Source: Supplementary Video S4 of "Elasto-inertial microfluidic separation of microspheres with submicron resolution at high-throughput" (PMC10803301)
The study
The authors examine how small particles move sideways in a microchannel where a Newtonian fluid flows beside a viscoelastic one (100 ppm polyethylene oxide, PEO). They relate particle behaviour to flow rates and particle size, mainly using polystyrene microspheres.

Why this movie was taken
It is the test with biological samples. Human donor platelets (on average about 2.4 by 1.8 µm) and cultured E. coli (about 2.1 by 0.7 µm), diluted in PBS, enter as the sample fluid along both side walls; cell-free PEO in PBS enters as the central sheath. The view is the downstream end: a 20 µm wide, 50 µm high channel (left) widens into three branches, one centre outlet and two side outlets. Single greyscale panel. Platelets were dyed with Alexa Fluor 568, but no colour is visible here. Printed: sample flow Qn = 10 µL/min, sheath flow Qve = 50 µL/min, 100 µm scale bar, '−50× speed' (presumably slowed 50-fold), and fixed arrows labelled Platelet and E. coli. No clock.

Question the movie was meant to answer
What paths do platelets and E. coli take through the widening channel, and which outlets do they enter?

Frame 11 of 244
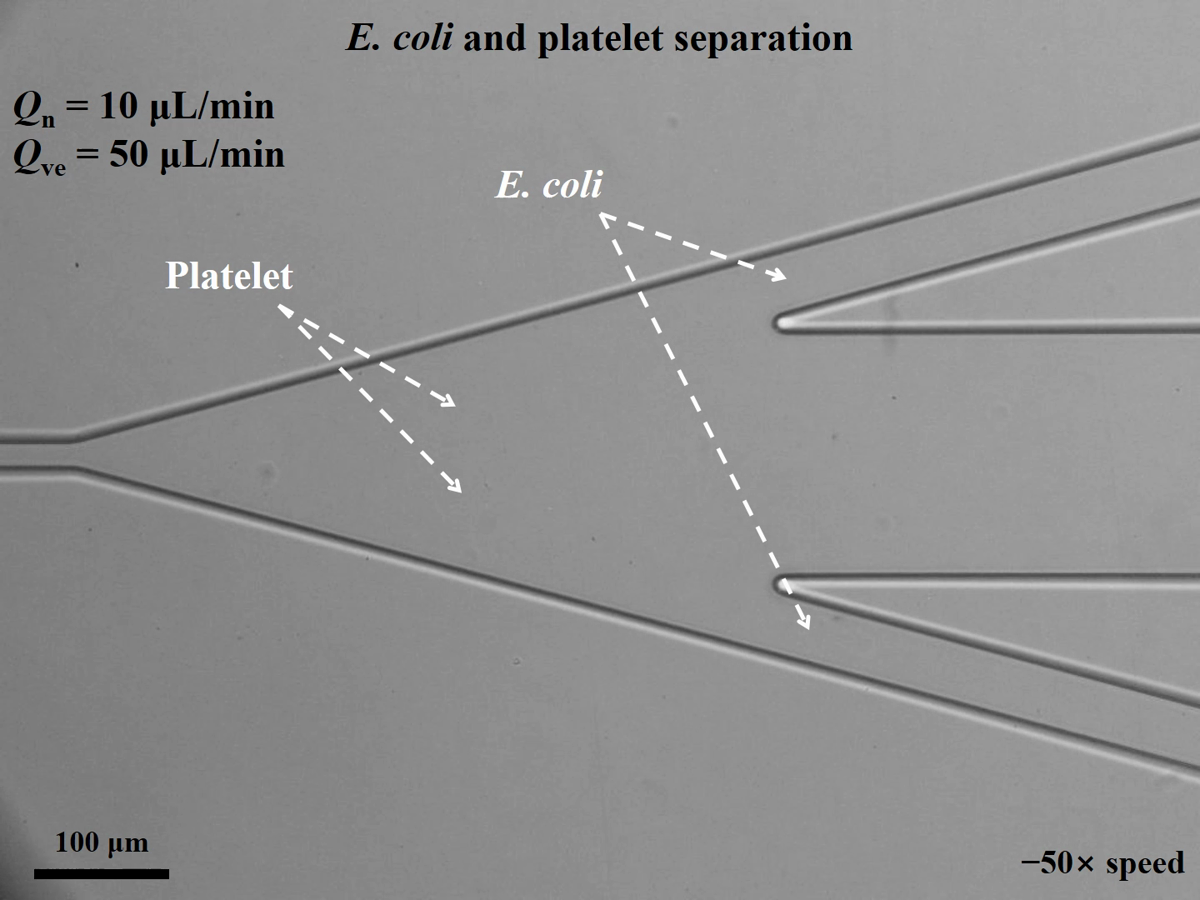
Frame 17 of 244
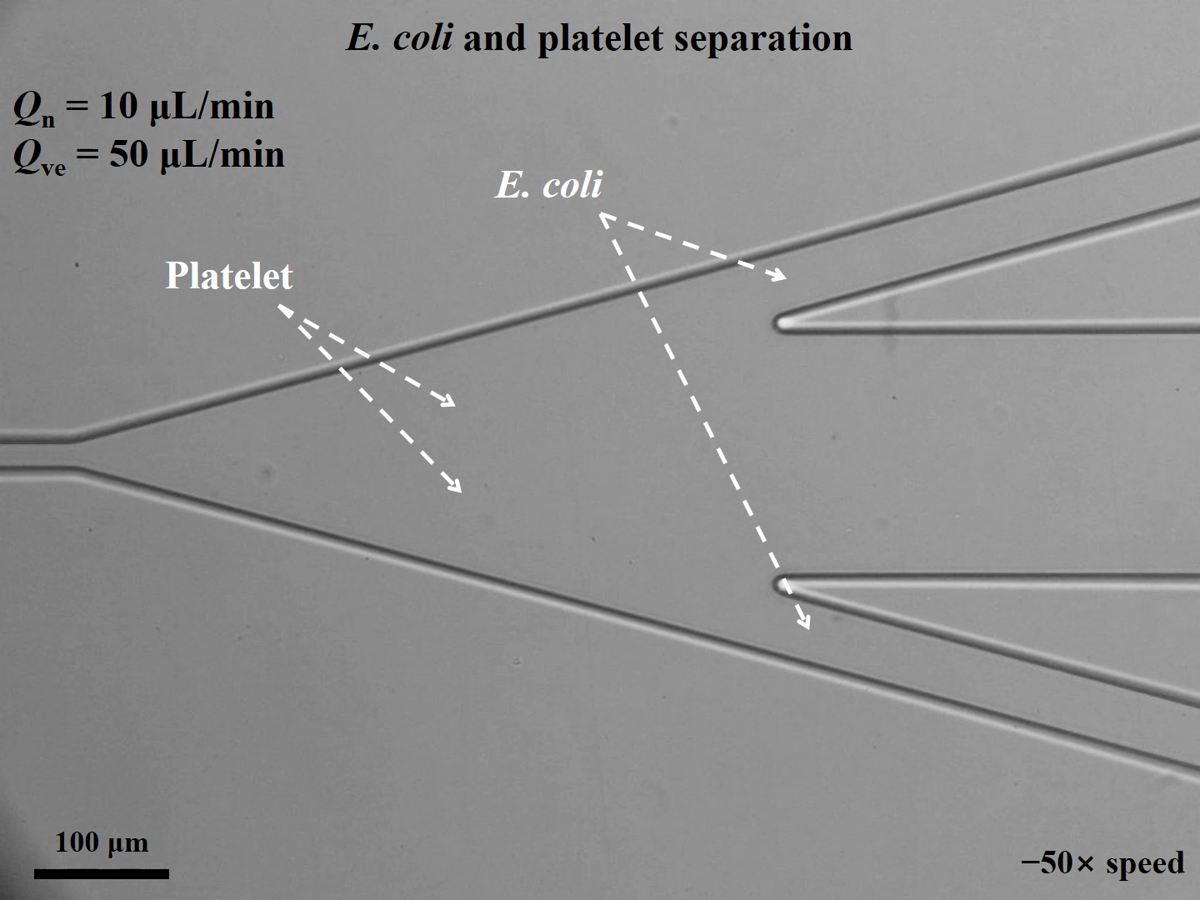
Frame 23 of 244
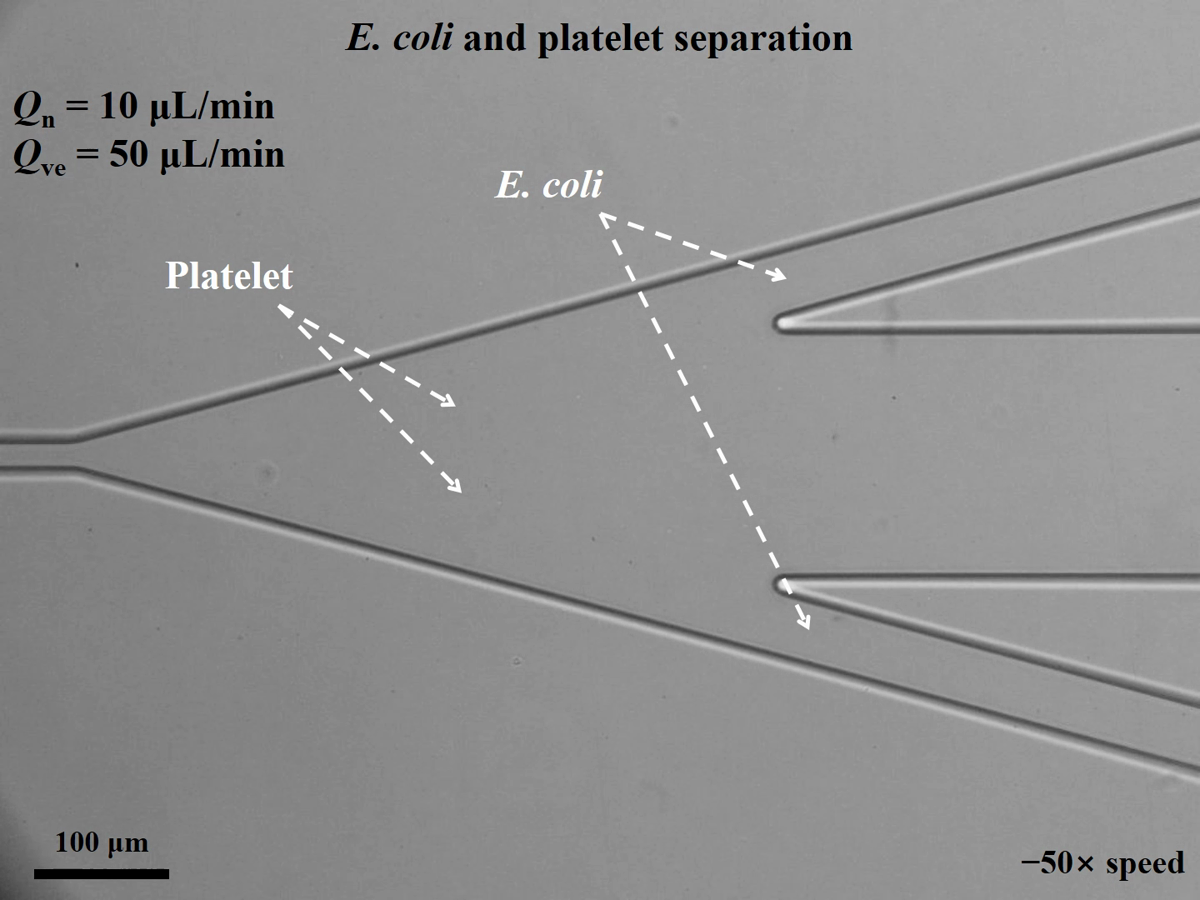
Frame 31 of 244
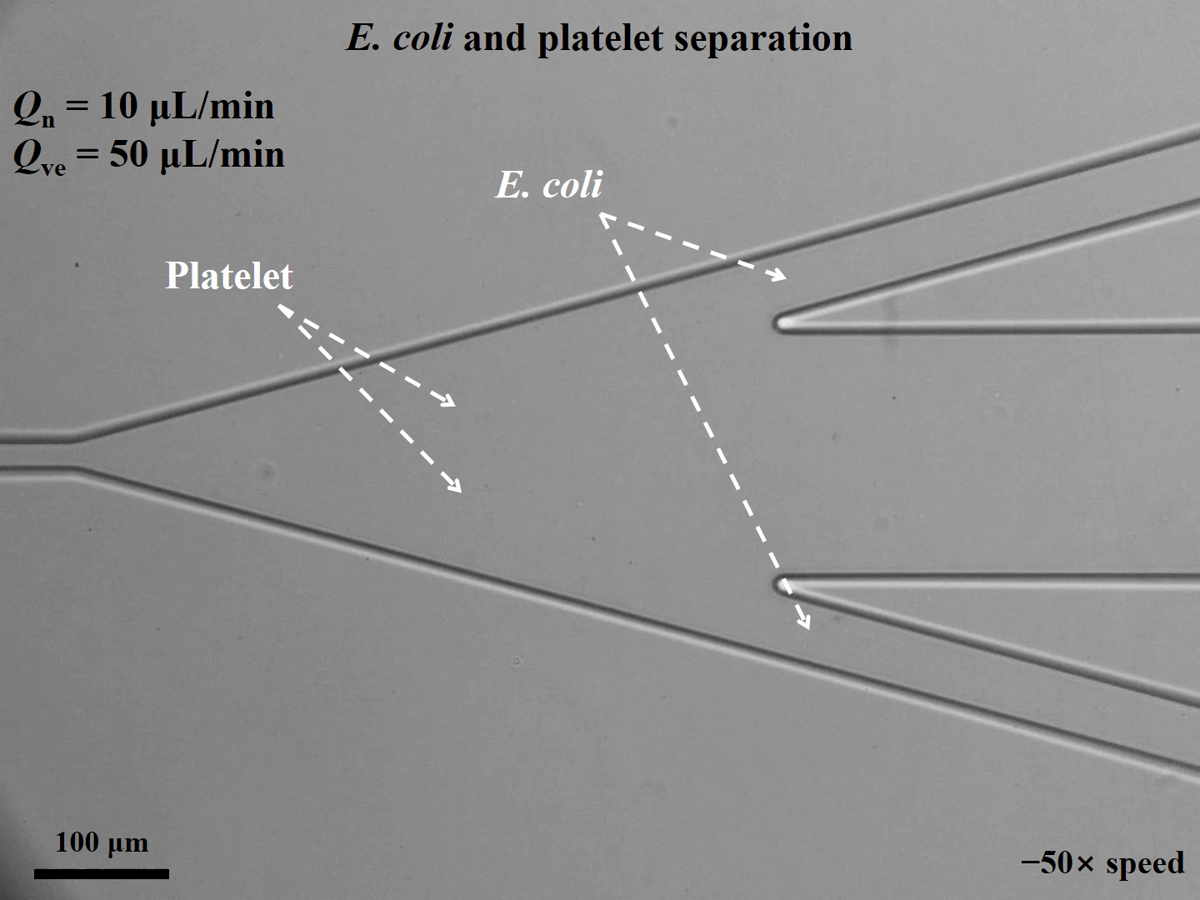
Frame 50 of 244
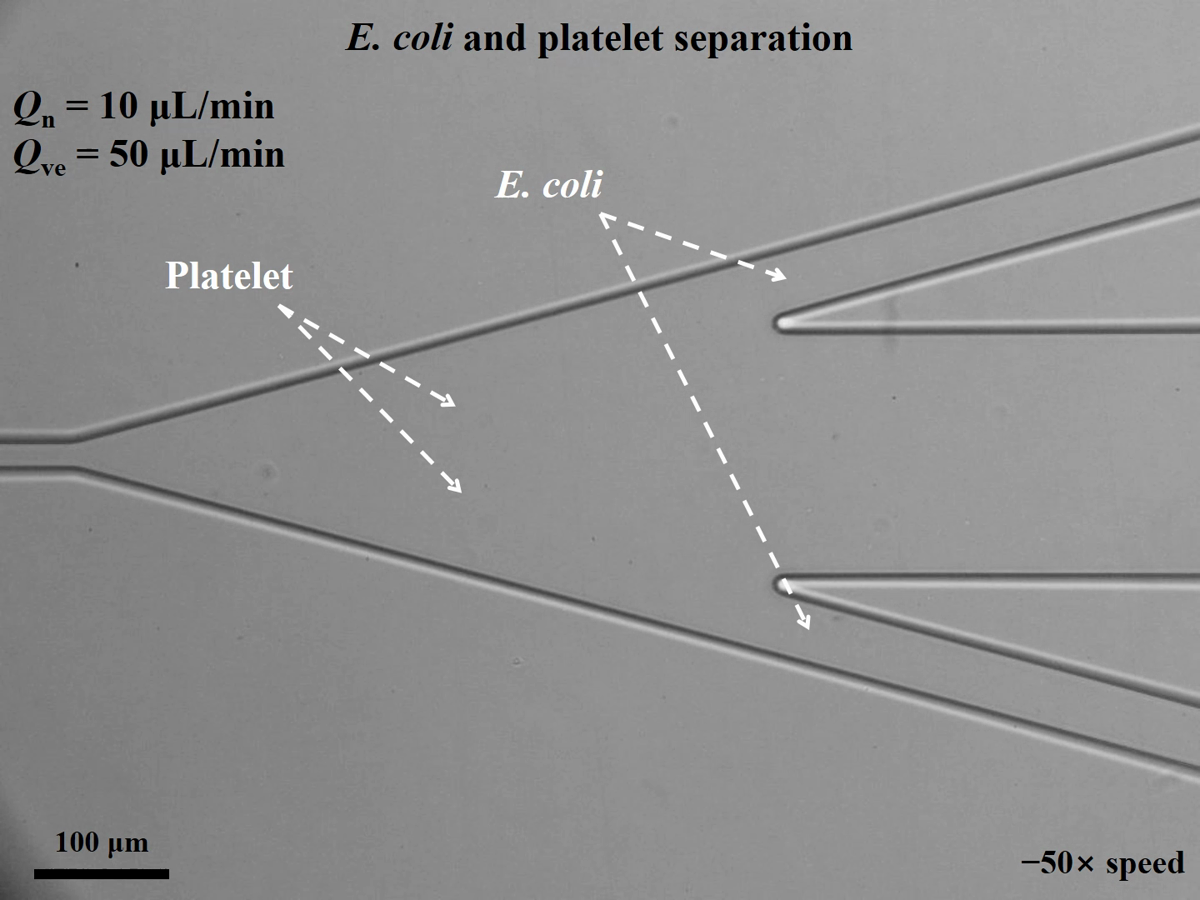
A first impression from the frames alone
Platelet-like cells stop in two off-centre lanes deep inside the PEO instead of meeting at the midline. Seen: cells from the two walls form separate streams, about 40% of the way from midline to wall. The clear cases hold that fraction through the widening (frames 11-20, 53-62, 133-141, 232-241). Established: in many viscoelastic flows particles are driven towards low-shear regions such as the channel centre, and at low Reynolds number cells otherwise follow streamlines. Inference: with simple flow profiles and the printed flow rates, this lane maps back to roughly 3 µm from the midline of the 20 µm channel. That is about 7 µm from the wall and some 3-4 µm beyond the expected PBS/PEO boundary. The cells therefore overshoot the interface by more than a cell diameter yet do not reach the centre. Possible causes are a true off-centre balance of elastic and inertial forces, a push that acts mainly near the interface and then fades, or too short a channel. The background does not explain where migration should stop.

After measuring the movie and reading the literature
Platelets settle in two off-centre lanes, as reported
Platelet-labelled particles pushed from the channel sides into a polymer fluid gather in two lanes on either side of the middle rather than in one central line, a real effect that the source paper itself draws, plots for beads and explains as two resting positions.

The question was whether cells that leave the wall streams and enter the central polymer fluid really stop in two lanes short of the middle, and whether that needs explaining.

First, what could not be tested: whether the lanes are a finished balance. That needs positions along the narrow channel, which neither the movies nor the paper shows. Individual cells could not be followed reliably either.

The lanes are real. Only 3 of 283 detected dots lie in the inner fifth. Through the widening the median position is 0.39-0.42 of the distance from midline to wall, and in the centre outlet the lanes run level about 47-53 µm off axis. They are not perfectly tight: 30 of 157 outlet dots fall outside 36-60 µm, mostly further out. Faint artificial cells are recovered as often in the core as in the lanes, and the lanes do not drift. Much dimmer cells would be missed everywhere, and the first part of the widening has too few dots to judge. Cell identity comes from the printed labels and the paper's platelet-only panel.

The pattern is not special to platelets. In 3 of 3 bead movies the centre-outlet particles form two lanes, with 0 of 113 and 0 of 154 core detections in the two brightfield ones, while smaller beads stay near the walls.

Converted back to the narrow channel, the lane lies about 3 µm from the midline, uncertain by about 1 µm. The paper's measured sample layer is about 3.4 µm thick, so cells lie roughly 2-4 µm inside the interface. This is inference; the interface is not visible here.

What was presented as unexplained is in the source paper. Its mechanism section gives larger particles two equilibrium positions, set by shear-gradient lift outward and elastic lift inward. Figures draw this, plot double peaks for beads and show paired platelet lanes. The channel length was chosen so that particles settle. The first reader's first candidate is thus the authors' own account, and the best supported at about 70%.

The main rival is slow unfinished migration. In a closely similar device B. subtilis took two symmetric positions yet moved slightly inward as the channel lengthened from 10 to 20 mm (PMC8766588). Two off-centre streams from competing forces are also known in single-fluid viscoelastic flow (PMC9781382).

One residue remains: platelets sit a little closer to the axis than 2.5 µm beads, one movie each, with different fluids and size spread. That is too weak to count. The observation is confirmed, ordinary for this field, and already reported by the source.

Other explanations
1. Migration still slowly continuing at 15 mm: about 23%. For: in nearly the same co-flow (100 ppm PEO; 10, 15 and 20 mm) B. subtilis moved slightly toward the centreline with length, described as cumulative (PMC8766588). Against: the short calculated focusing length. Not tested here; it can coexist with a balance point approached slowly.
2. Push acting only near the interface, then fading: about 5%. For: elastic force weakens toward the axis. Against: the lanes lie beyond the interface by more than a cell diameter on most estimates. Not separately testable here.
3. Detection effect or image artefact: about 1%. For: very dim cells would be missed (recovery 1-3%). Against: added dots of typical dimness are recovered equally in the core, and fluorescence shows the same lanes (S1; Fig. 7c 'Platelet only' also shows two lanes).
4. Splitting created by the expansion alone: about 1%. Against: wall-side and central beads keep separate steady fractions in the same flow. The narrow channel itself was not resolved.

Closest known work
Nearest: PMC10803301 (source, opened): the same lanes, drawn, plotted for beads and shown for platelets. Left as new: only a number for the platelet lane.
Nearest outside it: PMC8766588 (opened in passages): Newtonian sample beside 100 ppm PEO sheath in a channel 20 µm wide; B. subtilis take two sets of positions symmetric about the centreline, with shear-gradient lift named as the wall-directed force. Differs in species, flow rates and a slight dependence on channel length.
PMC9781382 (opened in passages): single shear-thinning fluid; one centre stream splits into two at higher flow by competing elastic, secondary-flow and shear-gradient forces. Differs in rheology; the source calls 100 ppm PEO a Boger fluid.
PMC13204369 (opened in passages): 50 ppm PEO; 5 µm beads leave the centre by inertial lift, 1 µm beads stay central.
PMC11196675 (opened in passages): contrasting single-centre focusing.
PMC10608855 (opened in passages): reverse fluid order; mid-size beads do not reach the centreline.
PMC8433399 (review, opened in passages): multiple equilibrium positions in non-circular channels.

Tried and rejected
Blind core in detection: rejected for cells of typical dimness, not for cells at 60% brightness. A first recovery test with a brighter template gave 100% everywhere and was too easy to count. Dark-polarity detections: none in the centre-outlet band, although Fig. 7c shows dark dots, so the still and the movie differ in contrast. Drift over time: lanes stable in three thirds. Linking between distinct frames gave 65 links and no speed peak, so no velocity or single-cell path is claimed; the first reader's frame-by-frame tracks were not reproduced individually. The first S1 lane readout locked on drawn wall lines and was discarded, then redone by colour.

